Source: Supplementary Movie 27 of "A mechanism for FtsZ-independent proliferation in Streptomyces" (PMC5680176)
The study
The authors compare wild-type S. venezuelae with a mutant lacking the cell division gene ftsZ. They damage the branching mycelium mechanically or with the wall-degrading enzyme lysozyme and follow what becomes of it.

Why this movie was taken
It belongs to the lysozyme-pulsing experiments, here with the wild type, loaded as spores into a CellASIC ONIX microfluidic chamber and grown in TSB medium at about 32 °C. The protocol gives four 20-min lysozyme pulses (two at 10, then two at 100 µg/ml) at higher flow pressure, with lysozyme-free medium between them. Single panel, greyscale transmitted light (apparently phase contrast), no fluorescent marker; in phase contrast, intact cells look dark and emptied cells pale. The paper does not name the regularly spaced round objects or the straight-edged region at the right. There are 217 frames; the methods give 5-15 min between images, but the exact interval for this file was not available. No clock, pulse marks or scale bar are visible in the first and last frames.

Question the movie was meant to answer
How do wild-type hyphae respond to lysozyme pulses, and does the response differ between parts of the mycelium?

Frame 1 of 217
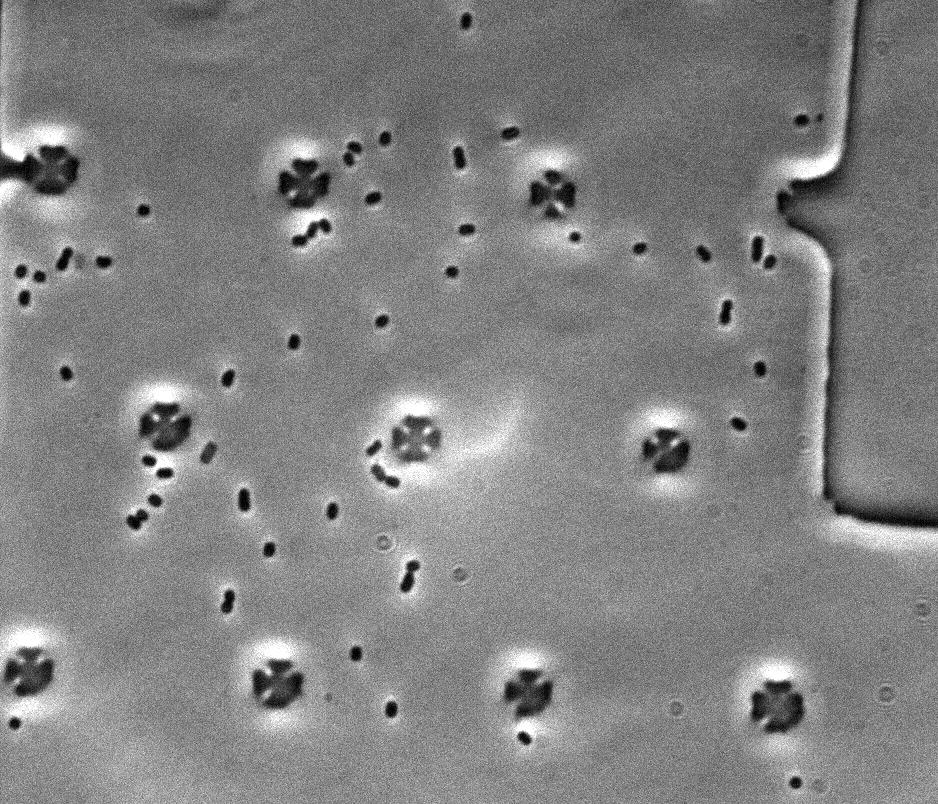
The system is a filamentous bacterium at the start of its life cycle, as spores that have not yet made a mycelium. In Streptomyces generally, a spore takes up water, resumes metabolism and pushes out one or two germ tubes. These grow by inserting new peptidoglycan at their tips and later branch along their flanks. FtsZ builds occasional cross-walls that divide the hyphae into long, multi-genome compartments without separating them. Lysozyme cuts the glycan strands of peptidoglycan, so a weakened wall can give way under turgor and the cytoplasm is lost. The pulses will test which parts fail, whether old hyphae, young branches or growing tips, and whether damage stays within one compartment, as cross-walls might allow.

For now nothing branches and no clear germ tube is visible. The spores lie scattered as compact ovals, some touching in pairs or short rows, either not yet separated from their spore chains or just settled together. Most are phase-dark, consistent with dense, intact contents. A few are paler, including an elongated one, and may be further into germination, emptied or slightly out of focus; one frame cannot decide. The evenly spaced round objects are probably chip supports, and the straight-edged region part of the chamber.

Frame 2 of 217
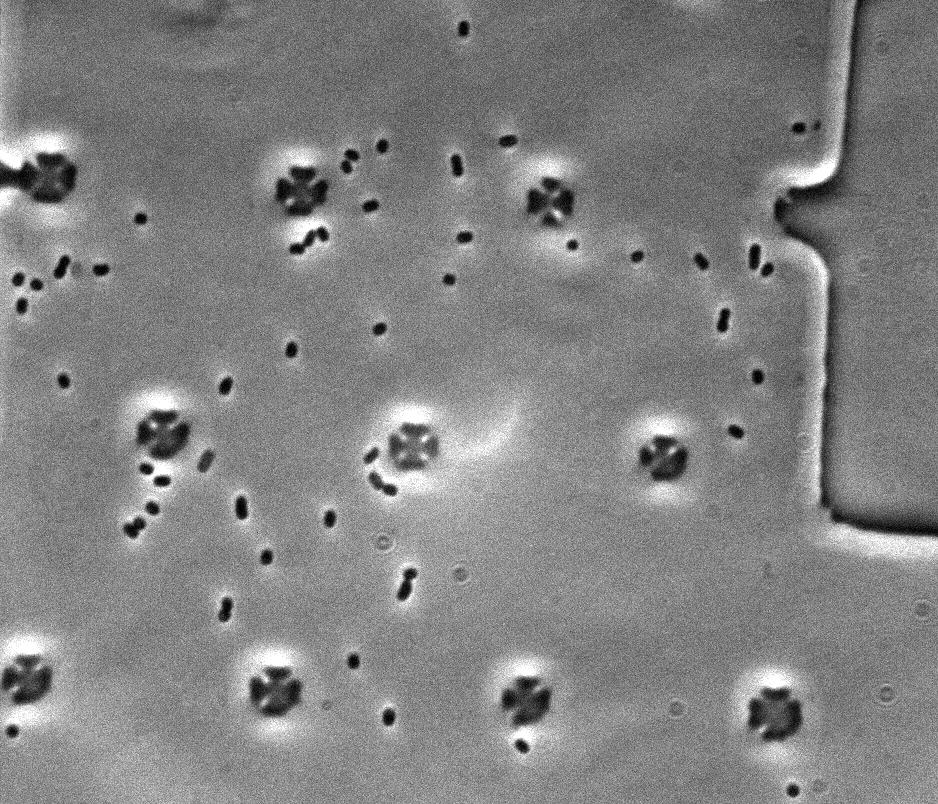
The spores did not visibly grow or germinate over this one interval. None puts out a germ tube, the pairs and short rows keep their arrangement, and no cell loses its contents. Spores and chip supports move together by the same small amount, so this is stage drift. It also means the trapped spores are holding their places against the medium flow, so individual ones can be followed.

The lack of change fits early germination, when a spore is probably rehydrating, restarting metabolism and loosening its thick coat before a new tip forms. In other work on Streptomyces, dormant spores are phase-bright and darken as they take up water, so these dark spores may already have begun. That corrects my earlier suggestion that the paler ones could be further along. The elongated pale cell stays pale with a fairly clear outline beside dark neighbours, which makes reduced contents more likely than poor focus, though neither is proven.

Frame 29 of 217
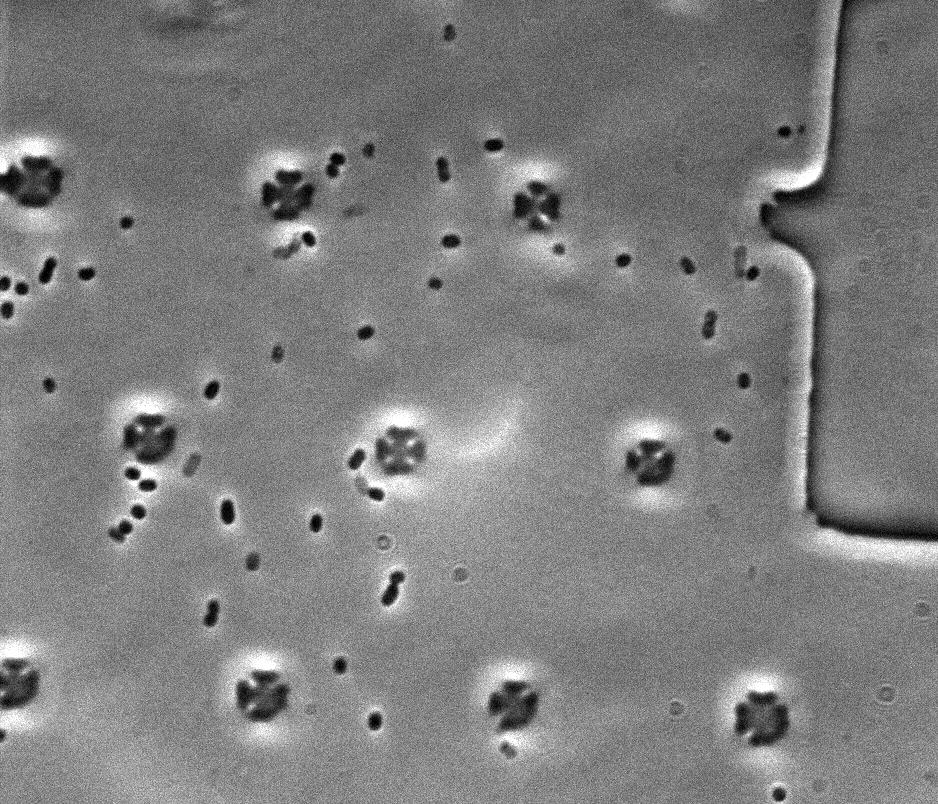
The spore population is splitting in two: some cells lose their dense contents while others stay dark, and still none has a clear germ tube. The losses are staggered. One spore below the upper row of supports is already pale by frame 7, and two in a nearby short row follow by about frame 11. The elongated cell beside the chamber wall fades progressively from about frame 10, and the pair below it dims later.

Pale cells keep their outlines, so probably their membranes fail and cytoplasm leaks out while the coat persists as a ghost. Touching neighbours often stay dark, so each spore seems to fail alone. The elongated cell that began pale fades further, supporting reduced contents. Poor spore viability or failed germination seems likelier than lysozyme, though without pulse marks I cannot exclude it.

Several dark survivors look slightly plumper, which would fit the swelling that precedes germ-tube emergence. The clearest is the spore beside the central support, whose outline has enlarged by about half since the start.

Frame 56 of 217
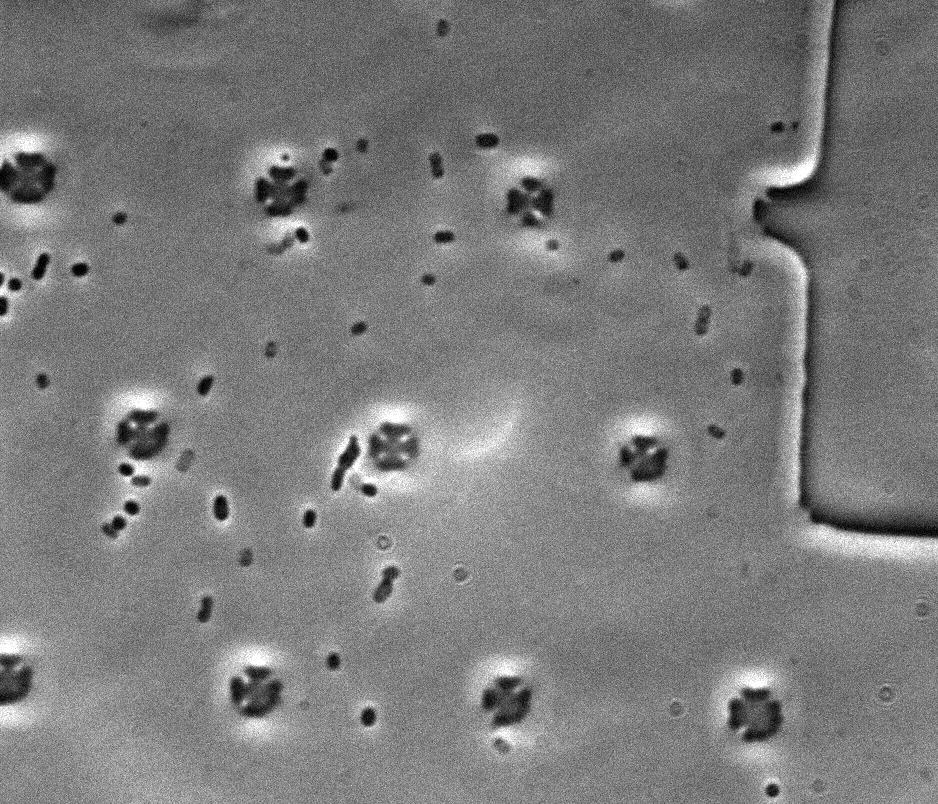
One spore has germinated, the first to switch from swelling to polarized growth. The spore beside the central support plumps up by about frame 43, pushes a tube from its lower end by about frame 47, and by frame 56 also extends at its opposite end. It now spans about three times its original length. In Streptomyces, DivIVA-based complexes direct new peptidoglycan to such tips, and probably do so here at both poles. The body and tubes stay dark, so cytoplasm is retained as the new wall expands. A spore near the left-hand support in the same row has enlarged and may be starting a bulge at one end.

Most other dark spores remain short, so the plumpness I noted earlier does not yet predict germination. Losses continue and are more widespread than single ghosts suggest: about 15 of 40 spores have now lost over a third of their early contrast or close to it, against about 7 at frame 29. The steady accumulation, without a burst, fits variable viability better than one pulse, though a pulse cannot be excluded.

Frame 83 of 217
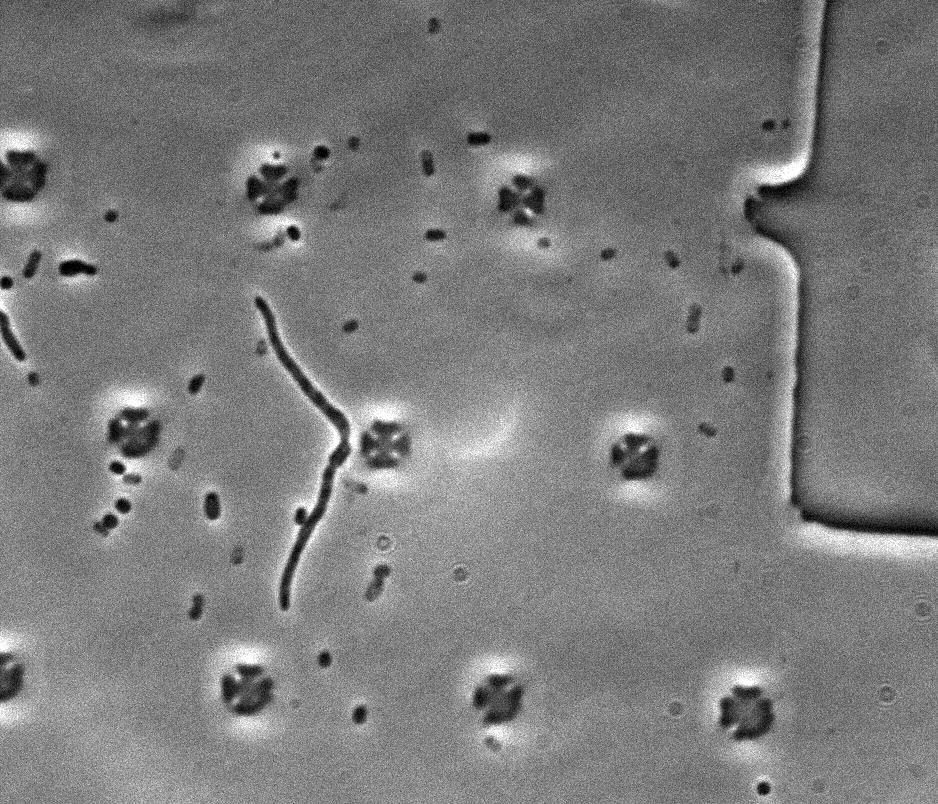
The germinated spore has become a two-ended hypha, and both tips are speeding up. The younger upper tube bends away from the central support by about frame 65, then straightens and overtakes the lower one, which quickens after about frame 69. The germling is now several times longer and still unbranched. In other filamentous Streptomyces, extension accelerates as the growing hypha makes more precursors for its few tips, probably the case here. The lower tube brushes past a dark spore, which stays intact.

Germination remains asynchronous. In the left-hand cluster, a spore at the field edge sends out a tube by frame 79, and one nearby elongates from about frame 74, then forms a narrow tube. The enlarged spore by the left-hand support has not followed, so my suspected bulge was premature.

The spore beside the germling pales around frame 69, and a rod-like cell near the new germlings dims later. Growing hyphae stay dark, so no lysozyme damage to them is evident yet.

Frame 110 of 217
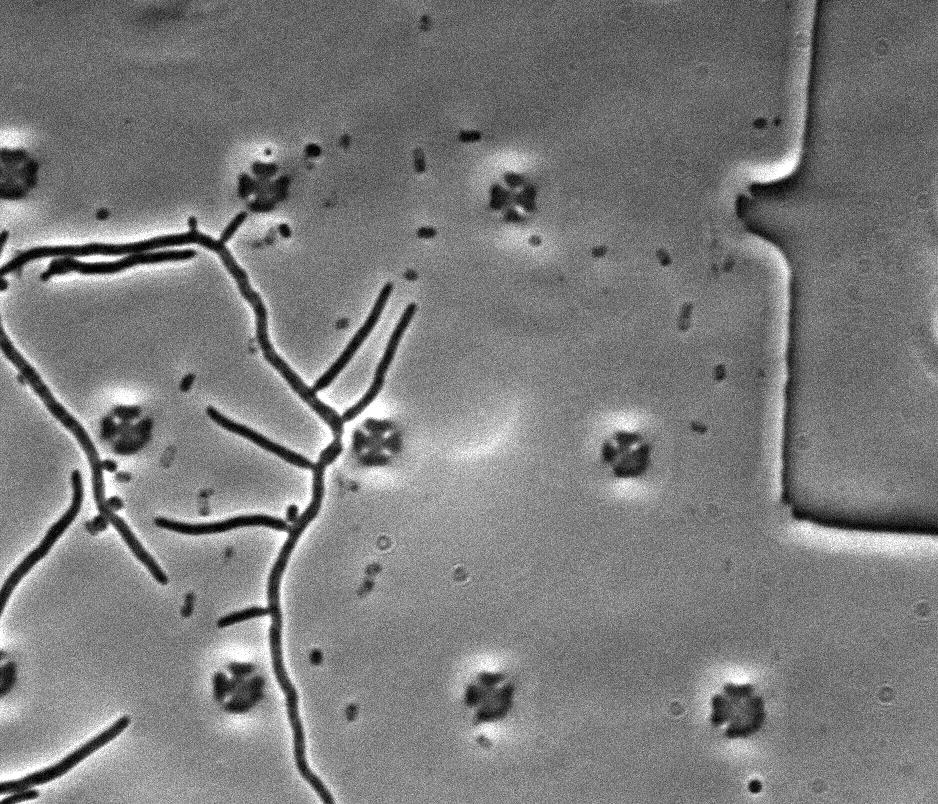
The germling becomes a mycelium by building new growth zones along its flanks. A nub appears near the old spore body by frame 92, and four short branches are distinct by frame 97. By about frame 105, new buds arise farther out, on the lower arm and at the upper arm's sharp bend. Branching thus starts in the oldest wall and follows the tips outward. In other Streptomyces, DivIVA foci shed from the tip complex seed later branches, probably the case here. Each added tip multiplies the sites of wall growth, while both original tips keep advancing to the field edges.

The left-hand germlings join in. One hypha curves past a support and through the spore row; the other grows alongside the first hypha in the opposite direction, and more hyphae enter from the left.

A plump dark spore between the left-hand support and the germling empties around frames 92–97, so swelling does not guarantee germination. Hyphae stay dark, without visible lysis; cross-walls cannot be resolved.

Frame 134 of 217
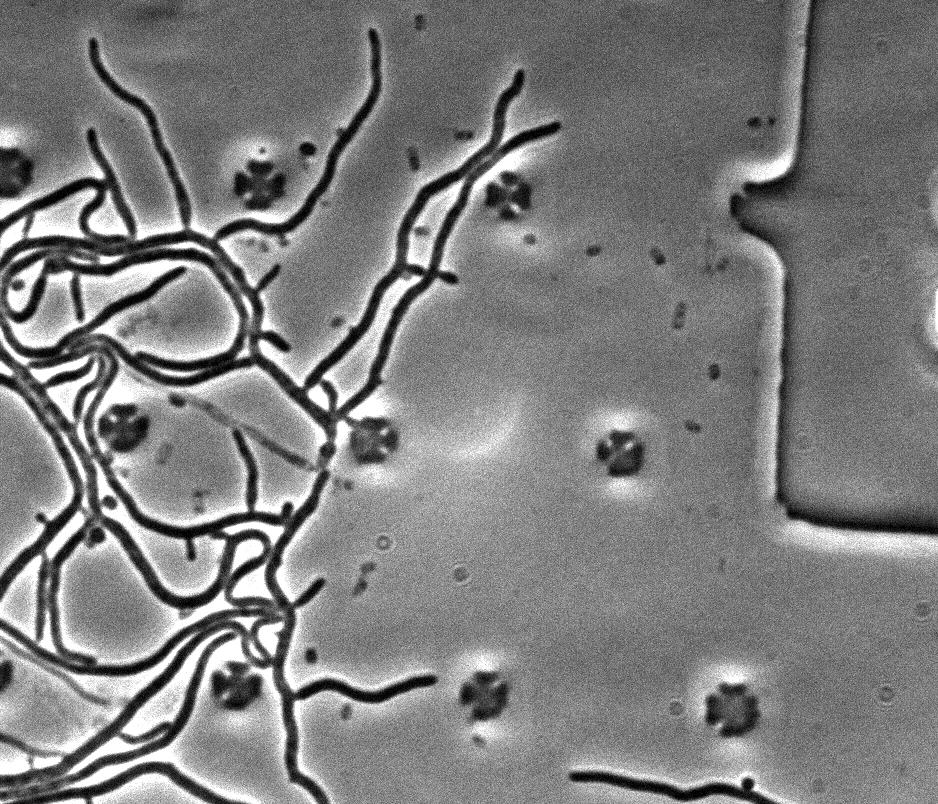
The mycelium is densifying through tip growth and branching when one leftward branch of the oldest hypha ruptures, and the loss stays local. The branch advances until frame 119, then its tip draws back and the parent stretch just below its base pales at frame 120, as if turgor were lost. Granular material, probably cytoplasm, appears beyond the tip from frame 121, while the branch is still dark. The branch dims from about frame 125 and is a thin ghost by frame 134. Leakage at the tip therefore precedes emptying. A crossing branch reaches it only after frame 121, so contact did not cause the failure. The parent stays dark beyond the pale stretch, so cross-walls, unresolved themselves, probably sealed the neighbours off. That is the compartment protection FtsZ should provide.

Two more hyphae at lower left lyse around frames 132–134: material appears beyond one tip at frame 132, both pale together by frame 134, and a new bud already rises from the dark hypha alongside. Two simultaneous losses could reflect an early pulse or one shared compartment; nearby tips keep extending.

Elsewhere, a left-hand germling's tip meets the first hypha around frame 118, and the filament behind it then buckles into loops, as expected if tip extension keeps pushing against an obstacle. The paired upper branches lengthen, cross and rebranch.

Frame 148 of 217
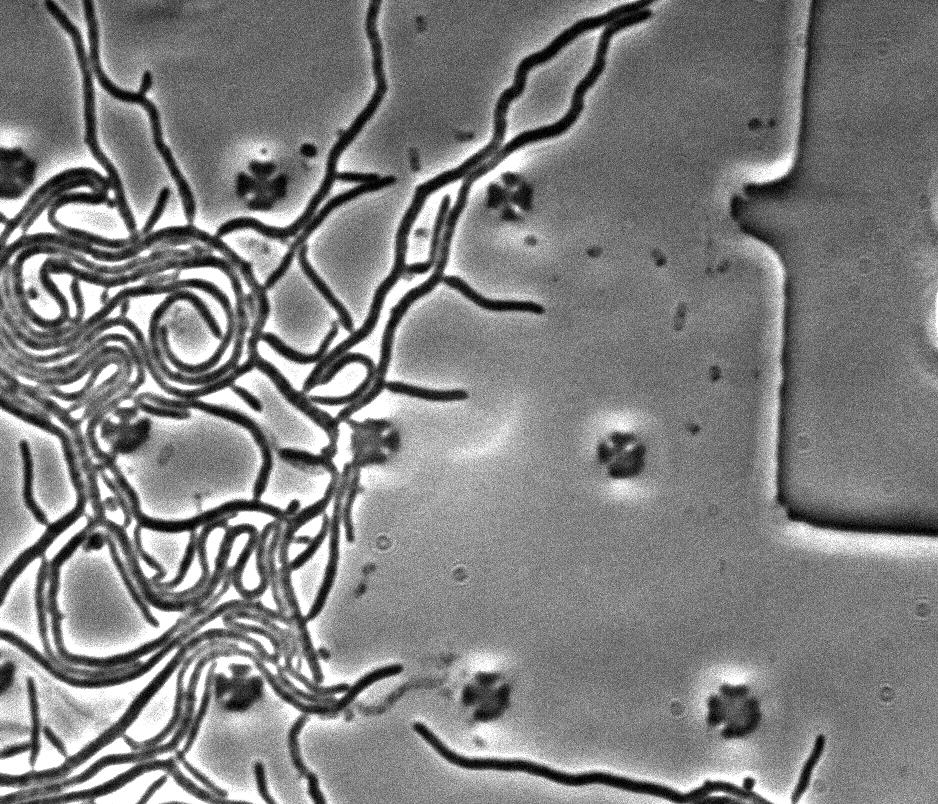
The mycelium keeps growing while another branch ruptures at its tip, again leaving its neighbours intact. The rightward branch near the lower support stops extending around frame 136, just short of the support. Granular material, probably spilled cytoplasm, lies beside its tip from frame 138, yet the branch stays dark until it pales at frame 143 and becomes a ghost by frame 146. The parent hypha below its base greys at about the same time, with a sharp limit farther down, so the emptied compartment probably includes part of the parent. Leakage about five frames before emptying points to failure of the tip wall, perhaps because its young peptidoglycan is weakest. The support may have stalled the tip first, but a dark hypha crosses the branch's base only after the leak began. Local death amid growth argues against a strong, general lysozyme effect so far.

At the earlier ghost, a new dark branch grows from the parent along the same path by frame 146, so living cytoplasm beside the dead branch can found a new growth zone.

To the left, hyphae fold into tight meanders and one tip coils inside a loop, probably because extension continues in crowded space. New side branches spread outward from the upper pair.

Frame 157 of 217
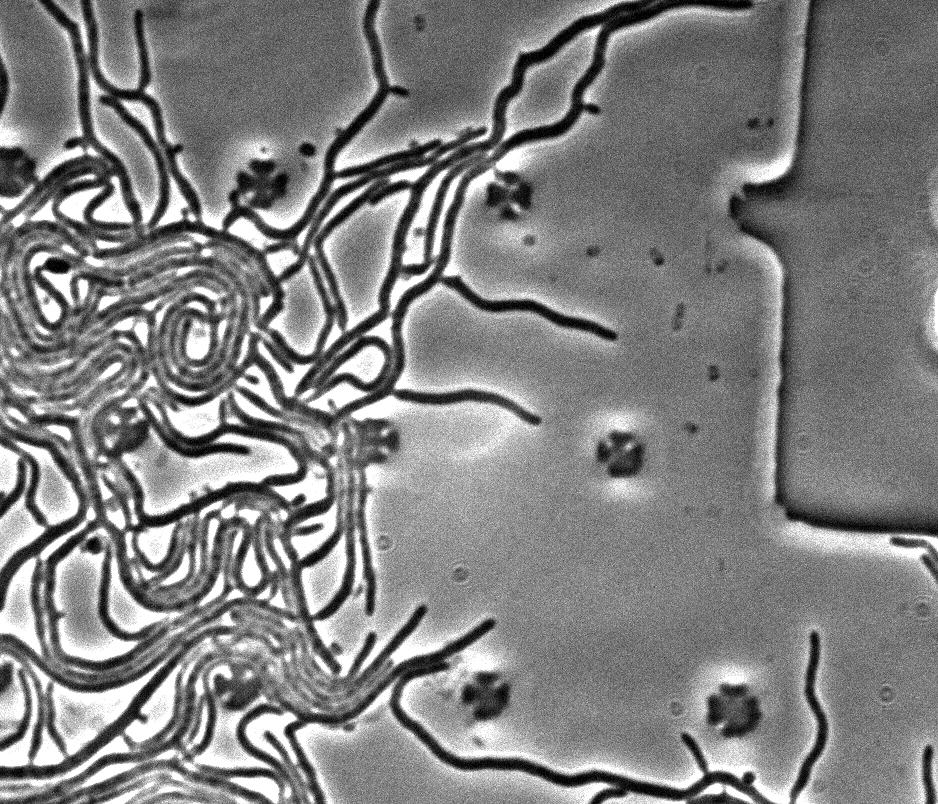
The mycelium expands without visible new lysis, so the earlier losses have not spread and growth still outweighs damage. Where the branch died near the lower support, a dark neighbour grows through the spilled material. A hypha arriving from the opposite direction meets this neighbour around frame 153 and turns to run alongside it. Living tips cross the site, so whatever killed that branch was probably confined to it.

Away from the crowd, the two rightward side branches advance into open medium, and new buds arise on the upper arms. In the crowded left, the coiled tip keeps extending and winds into a tight spiral by frame 157, while a long arc between supports is pushed outward, as expected if confined growth puts neighbours under compression. Tightly packed hyphae look greyer, but their phase halos overlap, so this need not be lost cytoplasm. A very dark spot appears in the left meander from about frame 153, perhaps a hypha forced upright or over another; swelling is also possible.

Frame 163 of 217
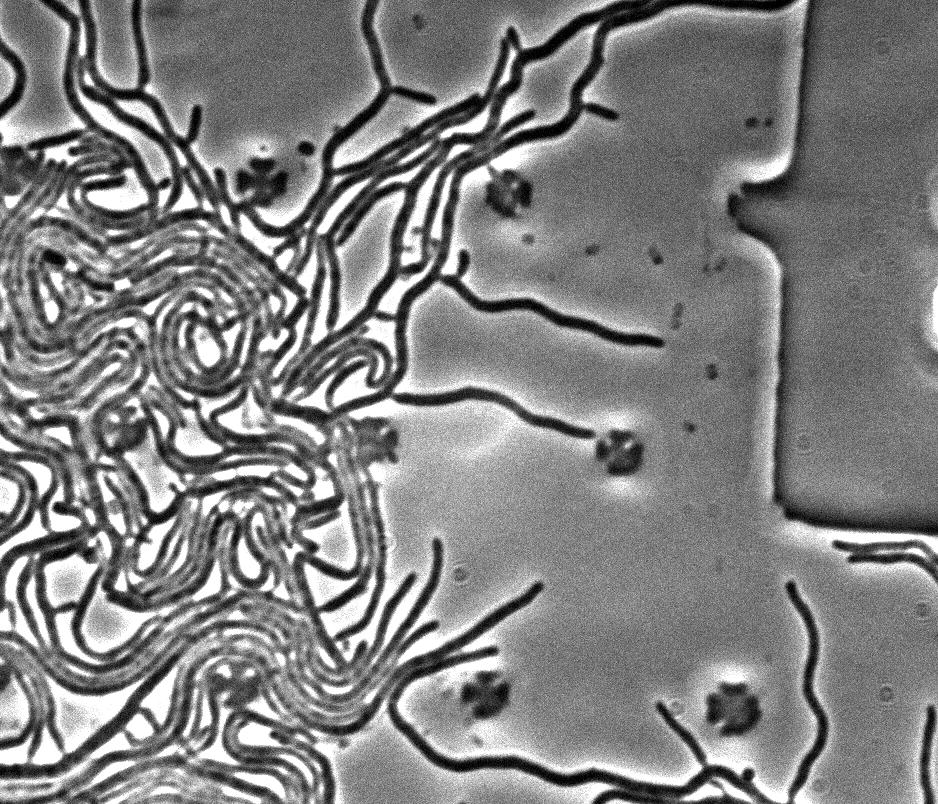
The mycelium keeps expanding with no clear new lysis, and its tips advance at a nearly steady pace from frame to frame. Neither the open-medium branches nor the crowded hyphae pause or pale, so this interval gives no sign of a damaging lysozyme pulse, although a weak one could pass unseen. Of the two rightward side branches, the lower reaches a chip support, while the upper gains a new branch near its base. Buds on the upper arms become short branches, again adding growth zones behind the leading tips.

In the crowded left, hyphae fill most of the open pocket between the supports. The loop beside the upper arm is pressed into a folded hairpin by frame 163, and the arc outside the spiral sharpens into an angular corner from about frame 159, probably because new length is being forced into confined space. These folded hyphae show no obvious leakage, which suggests their walls tolerate strong bending. The very dark spot has not spread or burst, so swelling ending in lysis looks less likely there.

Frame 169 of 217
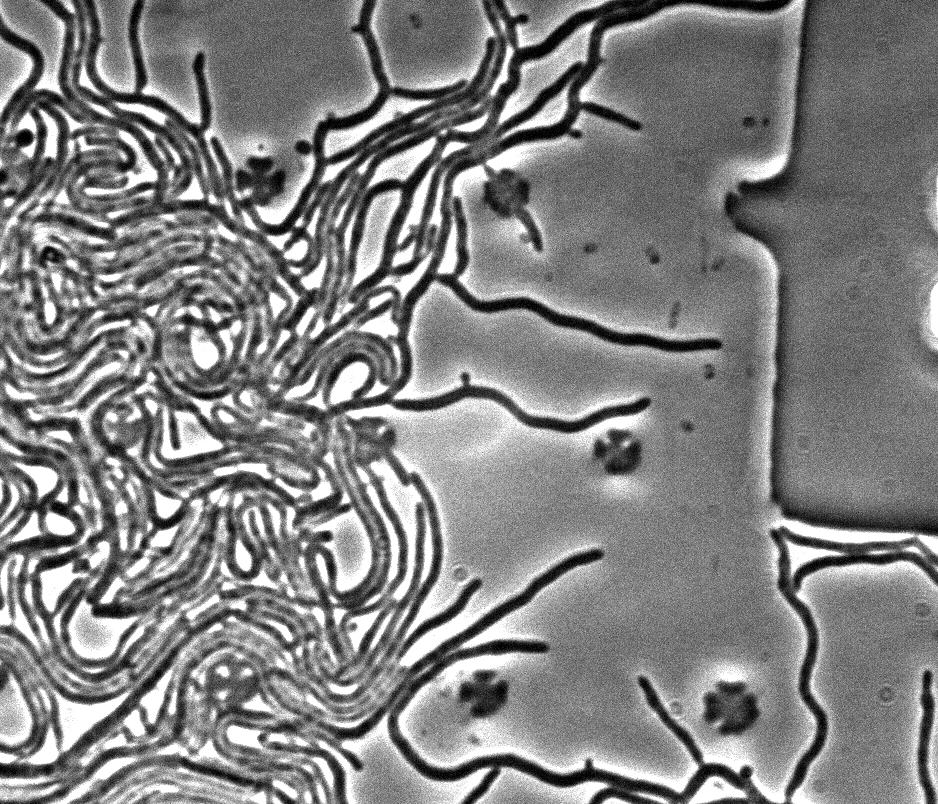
The mycelium keeps growing through its tips, without clear new lysis or a growth pause that would mark an effective lysozyme pulse. The upper of the two rightward branches advances steadily. The lower one turns at the chip support by about frame 165, passes over its near side and then gains a flank bud. An obstacle therefore redirects a tip without stopping extension. That makes blockage alone a weaker explanation for the branch that stalled and lysed beside another support. A dark tip emerges beyond the uppermost right-hand support around frame 165–166, probably after squeezing beneath it. At the chamber corner, two hyphae meet by about frame 168.

The crowded hyphae push outward, bowing the outer bundle into open medium, while the folded hairpin widens into a loop. The dark spot gains a pale centre by about frame 167, and a second appears farther up by frame 168. Both could be hyphae pushed upright and seen end-on, but local swelling remains possible. Increasing blur in the spiral fits hyphae stacking out of plane.

